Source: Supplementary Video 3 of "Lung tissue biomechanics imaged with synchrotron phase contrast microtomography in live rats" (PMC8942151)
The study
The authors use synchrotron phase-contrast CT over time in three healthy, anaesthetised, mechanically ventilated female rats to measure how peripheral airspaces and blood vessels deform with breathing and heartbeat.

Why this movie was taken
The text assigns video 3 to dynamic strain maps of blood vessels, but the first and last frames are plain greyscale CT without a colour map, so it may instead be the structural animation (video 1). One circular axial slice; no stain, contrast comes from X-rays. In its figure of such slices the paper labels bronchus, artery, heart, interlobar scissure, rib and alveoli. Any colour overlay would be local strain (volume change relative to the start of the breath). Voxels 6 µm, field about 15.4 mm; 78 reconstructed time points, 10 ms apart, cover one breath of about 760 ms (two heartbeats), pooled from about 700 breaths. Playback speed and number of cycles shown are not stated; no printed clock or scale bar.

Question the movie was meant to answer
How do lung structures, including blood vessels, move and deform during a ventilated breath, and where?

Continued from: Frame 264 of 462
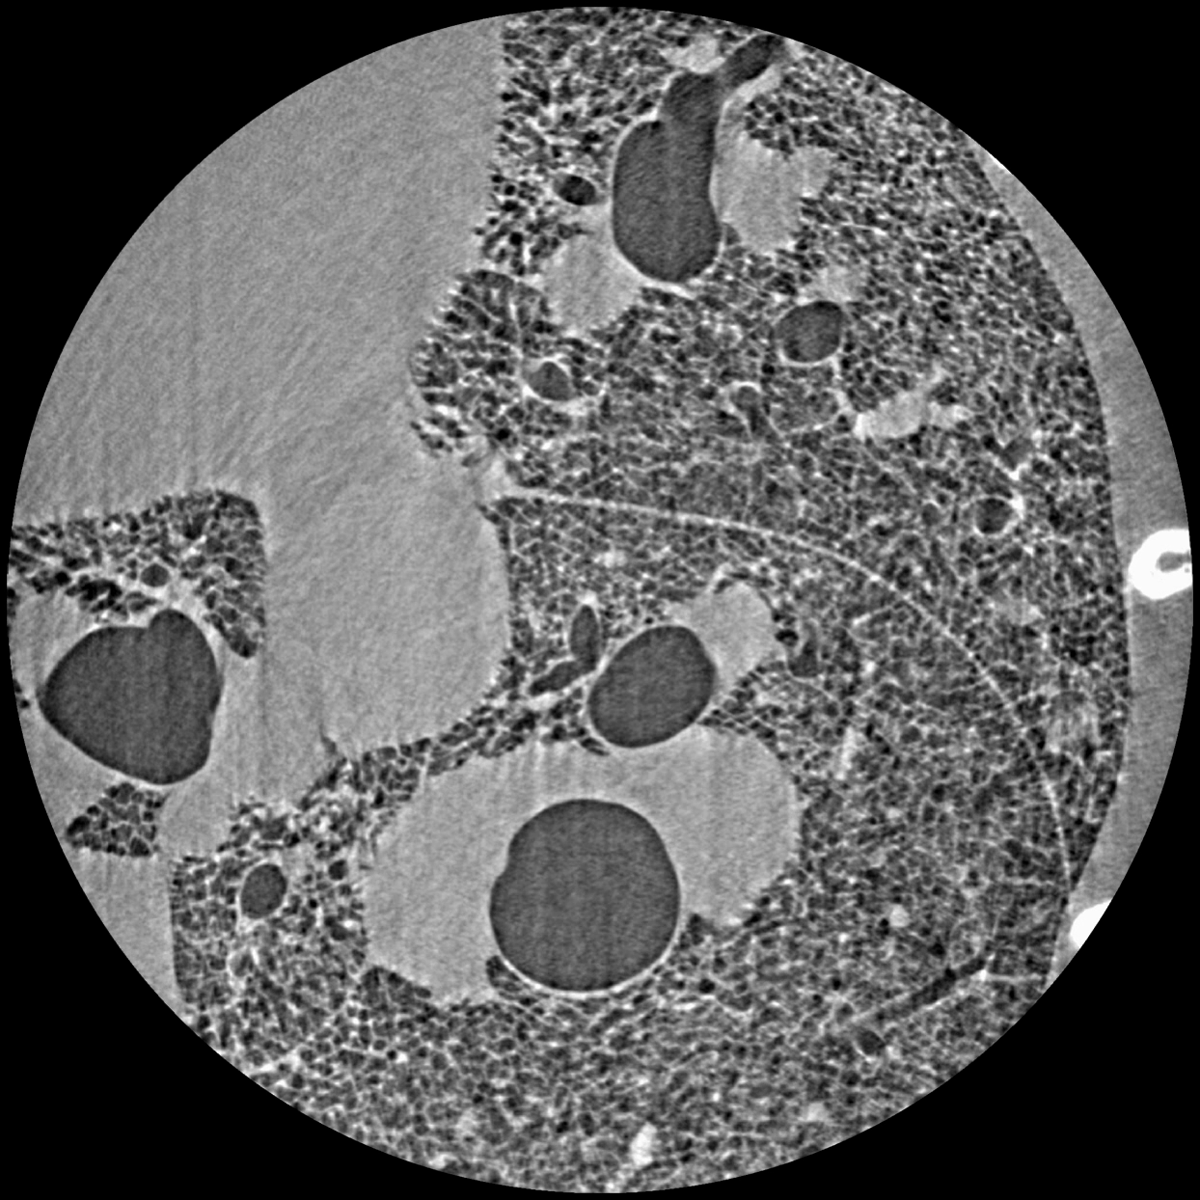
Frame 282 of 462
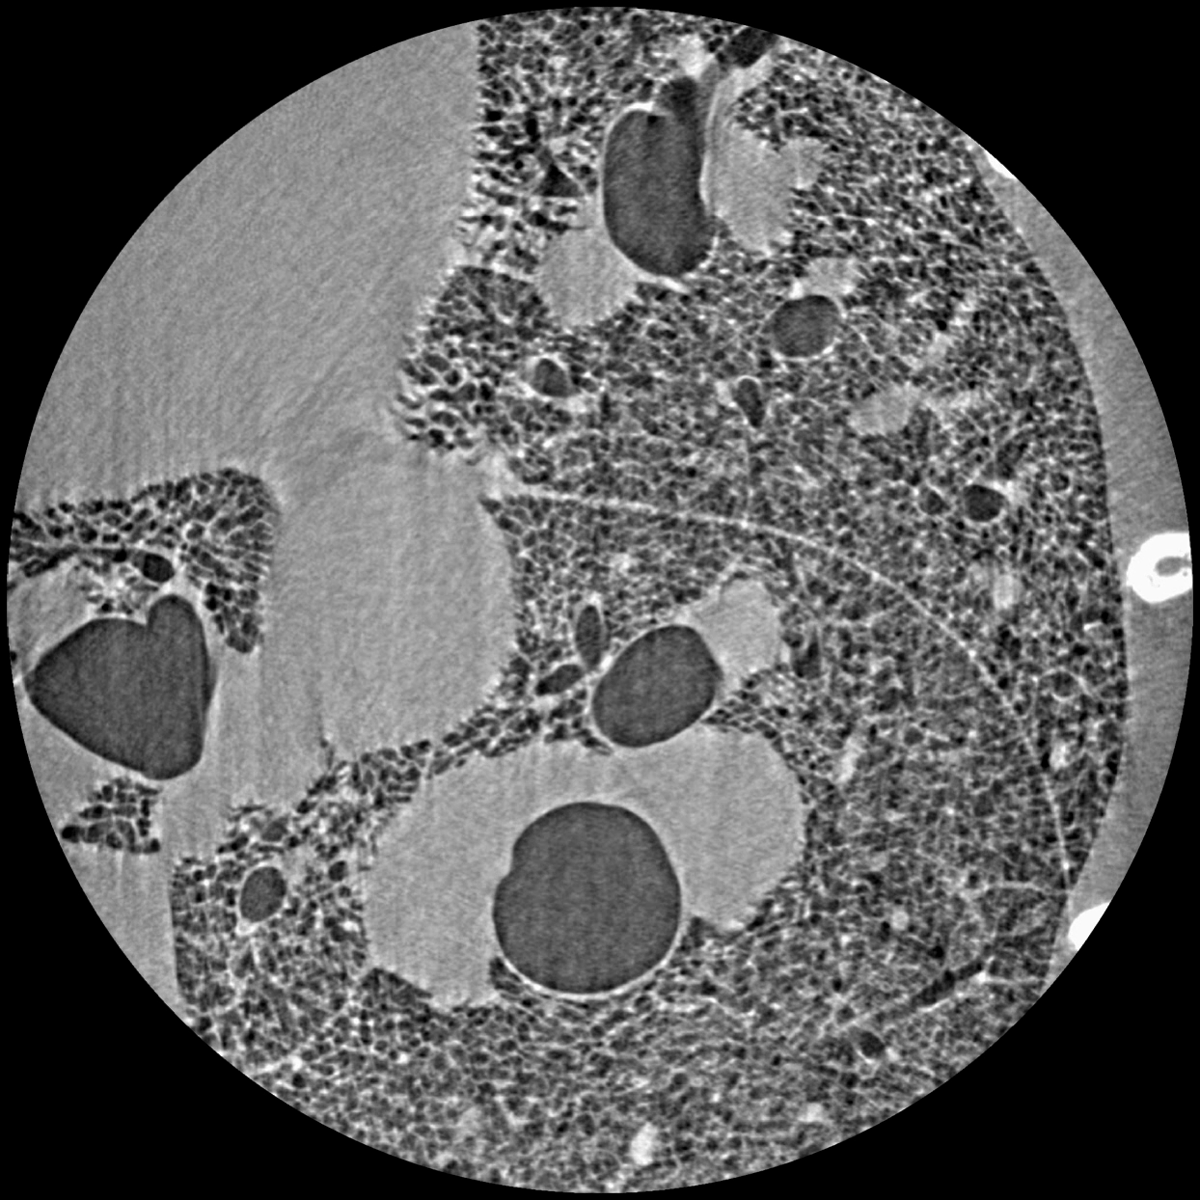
The heart keeps giving space back to the lung, extending the probable contraction. The upper-lobe border advances another 0.2–0.3 mm and lung on the heart's other face by a similar amount, in three steps (about 30 ms if the movie covers one breath). The rounded body widens by a further 0.15–0.2 mm, so it is still filling, if it is an atrium.

The upper lobe relaxes into that space: its main bronchus shifts about 0.2 mm toward the heart, while the airway near the ribs moves along the chest wall, undoing its earlier slide. Lower-lobe and largest bronchi barely move.

The plane also recrosses branch points in reverse. The upper-lobe bronchus pinches away from its side airway, and the pair beside the lower-lobe bronchus parts again, probably because the lung is returning along the body axis rather than its airways constricting.

Deflation runs beneath this. The rib section facing the fissure returns by another 0.03–0.04 mm, the chest-wall border moves inward by about 0.06 mm, and a bone edge re-enters at the upper-lobe chest wall. Together these are better evidence for expiration than any one alone, because they continue a trend that began before this step.

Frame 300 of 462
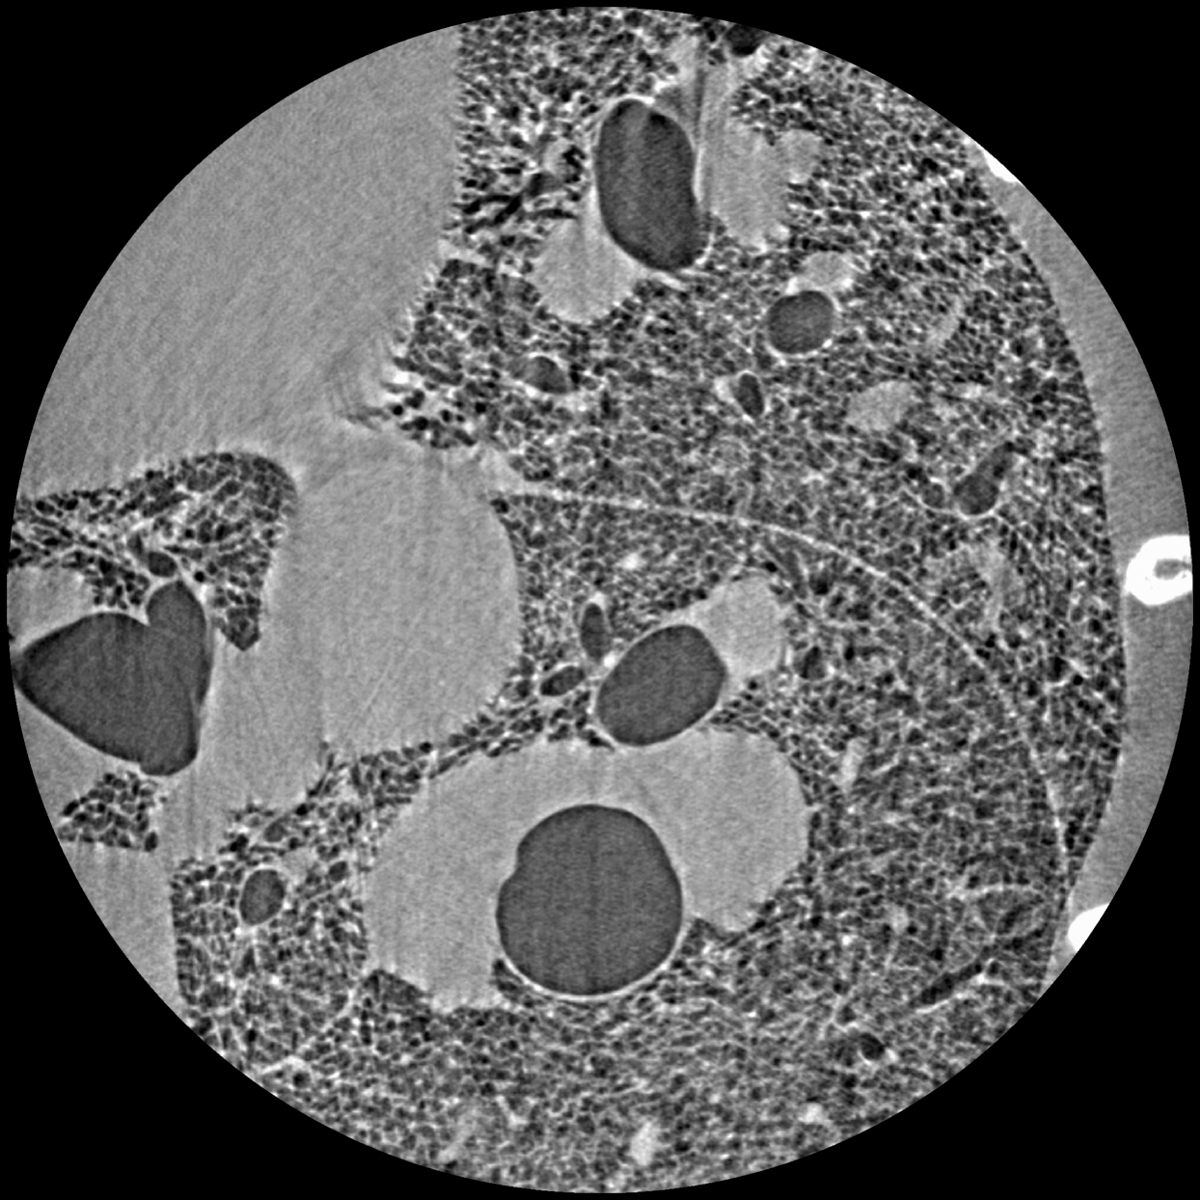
The heart is still giving space back to the lung, and the upper lobe is following as before. Over three steps (about 30 ms if the movie covers one breath), its border advances 0.15-0.25 mm, and lung on the heart's other face pushes about 0.1–0.2 mm further in. A faint, streaked wisp re-forms where the lobe's tip vanished one heartbeat earlier. Its gradual appearance suggests it is partly moving too fast to resolve or only grazing the slice, so it should not be read as stretched alveoli.

The same branch points are also returning: the airway near the ribs regains its limb toward the pleura, and the main upper-lobe bronchus loses its side airway. The lower lobe's lengthwise airway stays in view and its bronchus hardly moves, so this fast return is mainly an upper-lobe response to the heart.

Deflation continues more slowly alongside it. The rib section facing the fissure returns by about another 0.04 mm, the chest-wall border keeps moving inward, and the largest bronchus becomes slightly smaller in section, though its changed level may contribute. The rounded body hardly widens now, so any atrial filling has probably slowed.

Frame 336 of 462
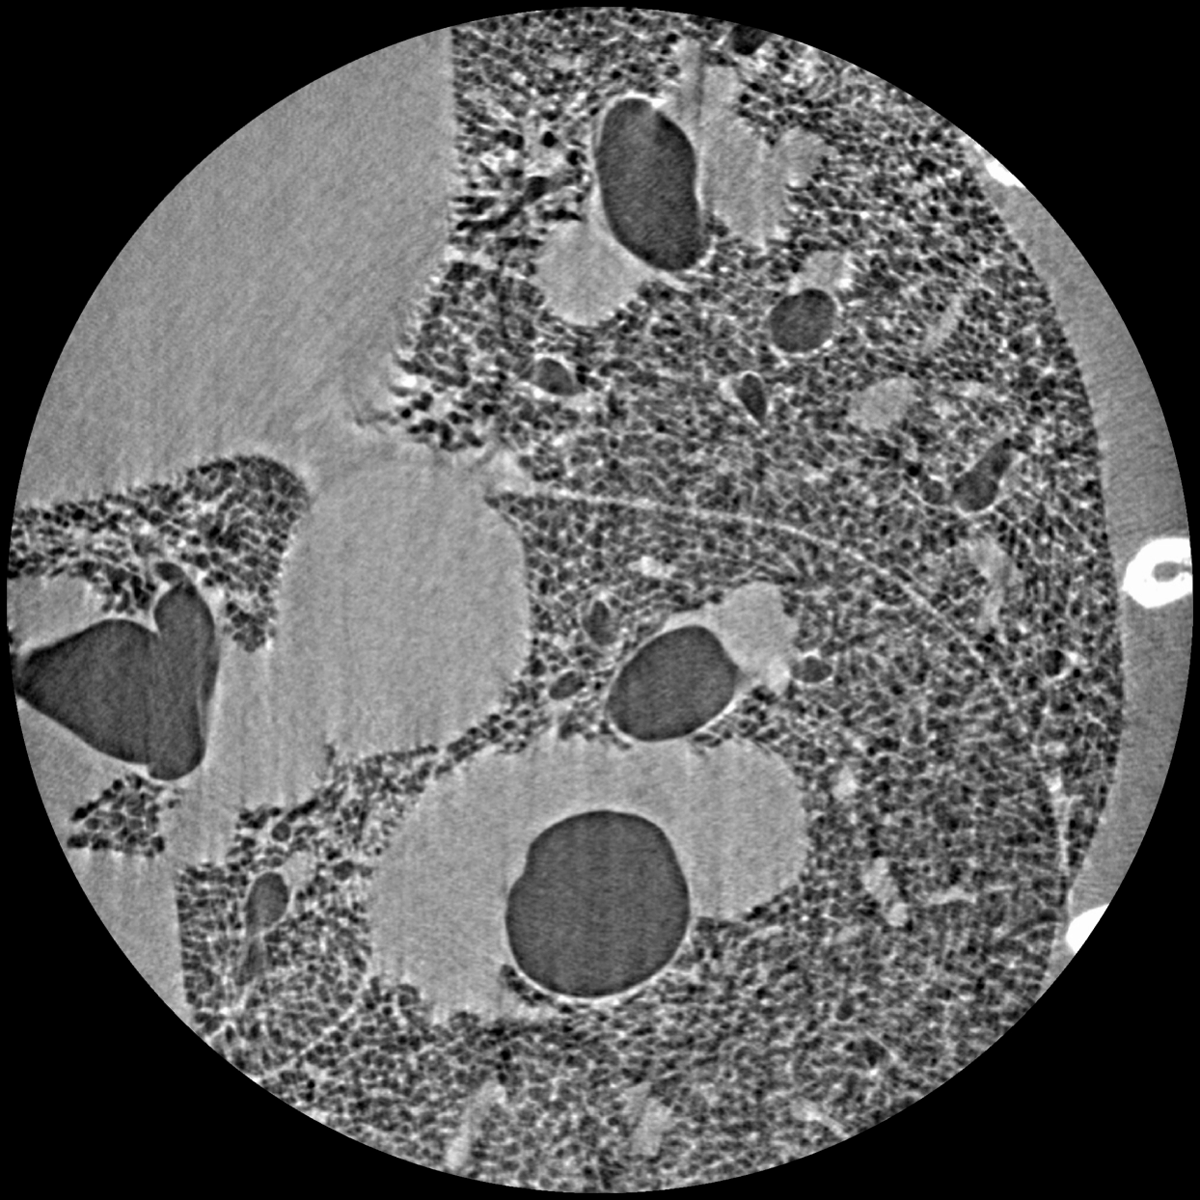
The heart passes the end of its contraction and starts, slowly, to take space back. The upper-lobe border advances less than 0.1 mm to about frame 312, then barely retreats. The faint tip behaves the same way but more visibly: it lengthens by about 0.4 mm, then shortens by roughly 0.7 mm by frame 336. Lung on the heart's other face advances about 0.05 mm and then yields about 0.15 mm.

The lower-lobe and largest bronchi, nearly still in the preceding steps, shift together by 0.1–0.2 mm away from the midline. The lower lobe also slides along the body axis, most clearly from about frame 318: its lengthwise airway near the ribs leaves the plane, a vessel cluster enters, and the airway beyond the largest bronchus gains a limb. These are probably returning levels of the tree.

This suits the later part of deflation. The rib section facing the fissure and the chest-wall border have almost regained their starting positions, and the largest bronchus is now about 8% smaller in section than at frame 246. A different bronchial level in the slice could account for some of that change, and the heart's turn may add to the lower-lobe slide.

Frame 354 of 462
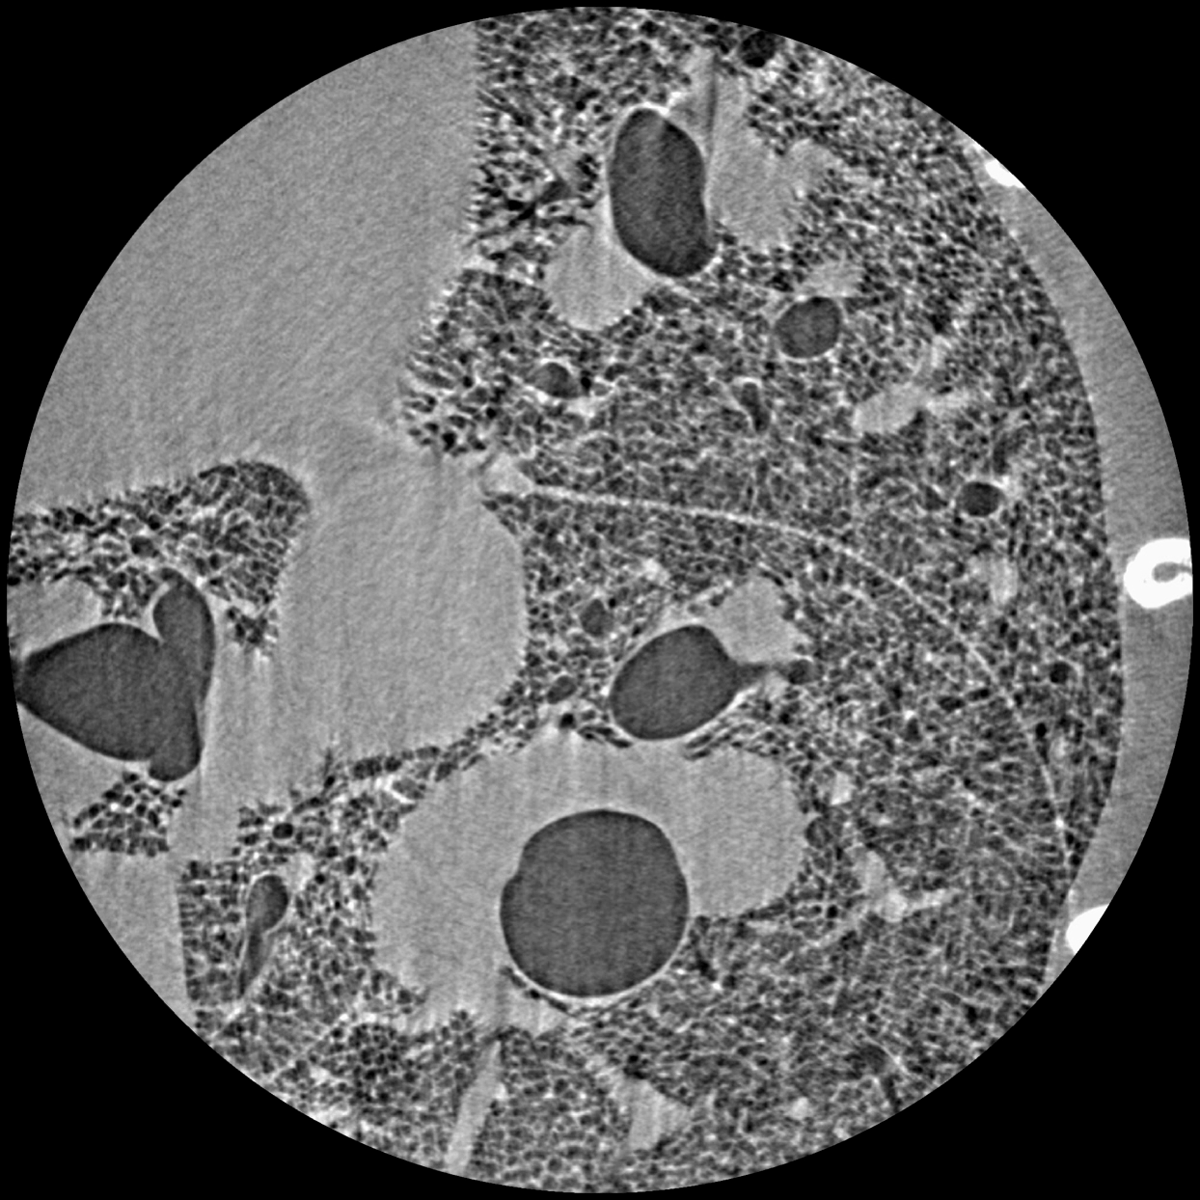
The heart is now refilling faster, while the lower lobe continues a slower return. The upper-lobe border at first barely moves, then retreats about 0.2–0.3 mm from the heart, mostly in the last two steps (about 20 ms if the movie covers one breath). Its main bronchus follows by about 0.15–0.2 mm. Lung on the heart's other face yields about 0.1 mm or less. The previous retreat began roughly 230 frames ago, fitting a second heartbeat.

The lower-lobe bronchus reopens its neck toward the daughter airway, progressively from frame 342, undoing the separation seen by frame 48. The lobe is therefore returning along the body axis. This junction did not reappear in the earlier beat, so its return belongs mainly to the breath, and deflation fits it. The slide quickens in the same steps as the border retreats, so the refilling heart probably adds to it.

The ribs are now almost still near their starting positions, which suggests the chest wall has nearly finished its expiratory return. The largest bronchus regains a little section as the heart refills, so that measure mixes cardiac push, slice level and airway calibre.

The airway near the ribs again loses its pleural limb and rounds up, as during the earlier filling, so the upper lobe mainly follows the heart.

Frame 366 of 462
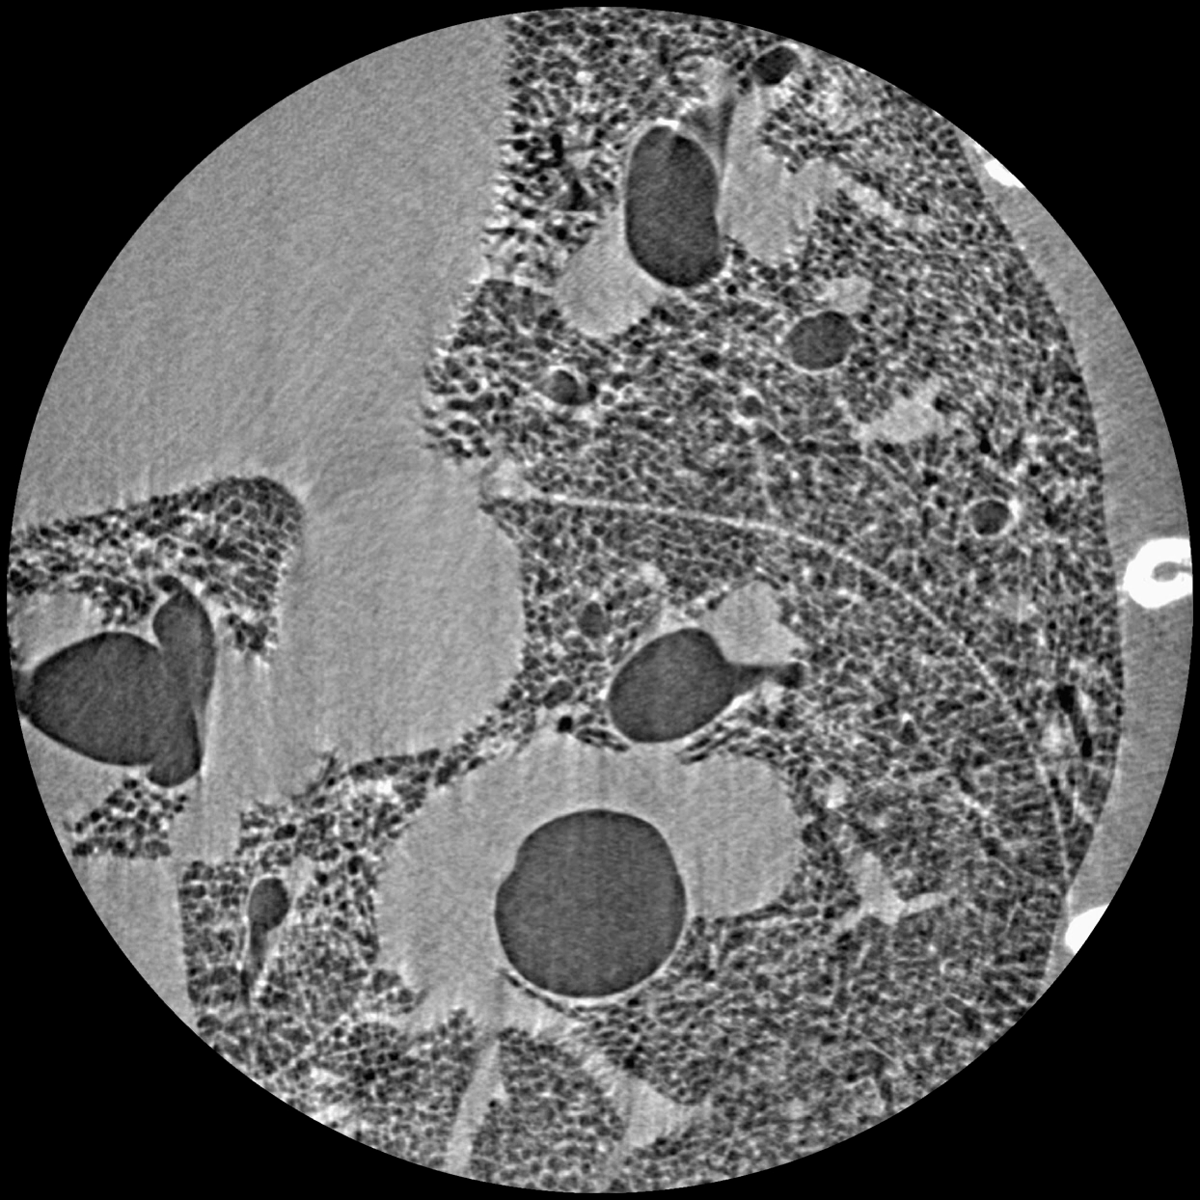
The heart is now filling more clearly, since lung yields on both of its faces. The upper-lobe border retreats another 0.25–0.3 mm in two similar steps (about 20 ms if the movie covers one breath), and lung on the other face now gives way by 0.15–0.2 mm. This pace resembles the first beat's filling, supporting a repeated cardiac drive.

The upper lobe is mostly displaced rather than just squeezed: its main bronchus follows by about 0.25 mm and the airway near the ribs slides along the chest wall. The fissure and lower-lobe bronchus barely shift, so the lobes probably shear or slip past each other.

The lower-lobe bronchus keeps its neck open toward the daughter. A lengthwise airway near the ribs re-enters in the last step; it lies on the upper-lobe side of the fissure and also appeared during the first filling, so its return is another sign of the upper lobe sliding with the heartbeat.

The rib section facing the fissure does not move during these steps. Fast lung motion beside a still chest wall fits a cardiac drive late in expiration better than a ventilator stroke.

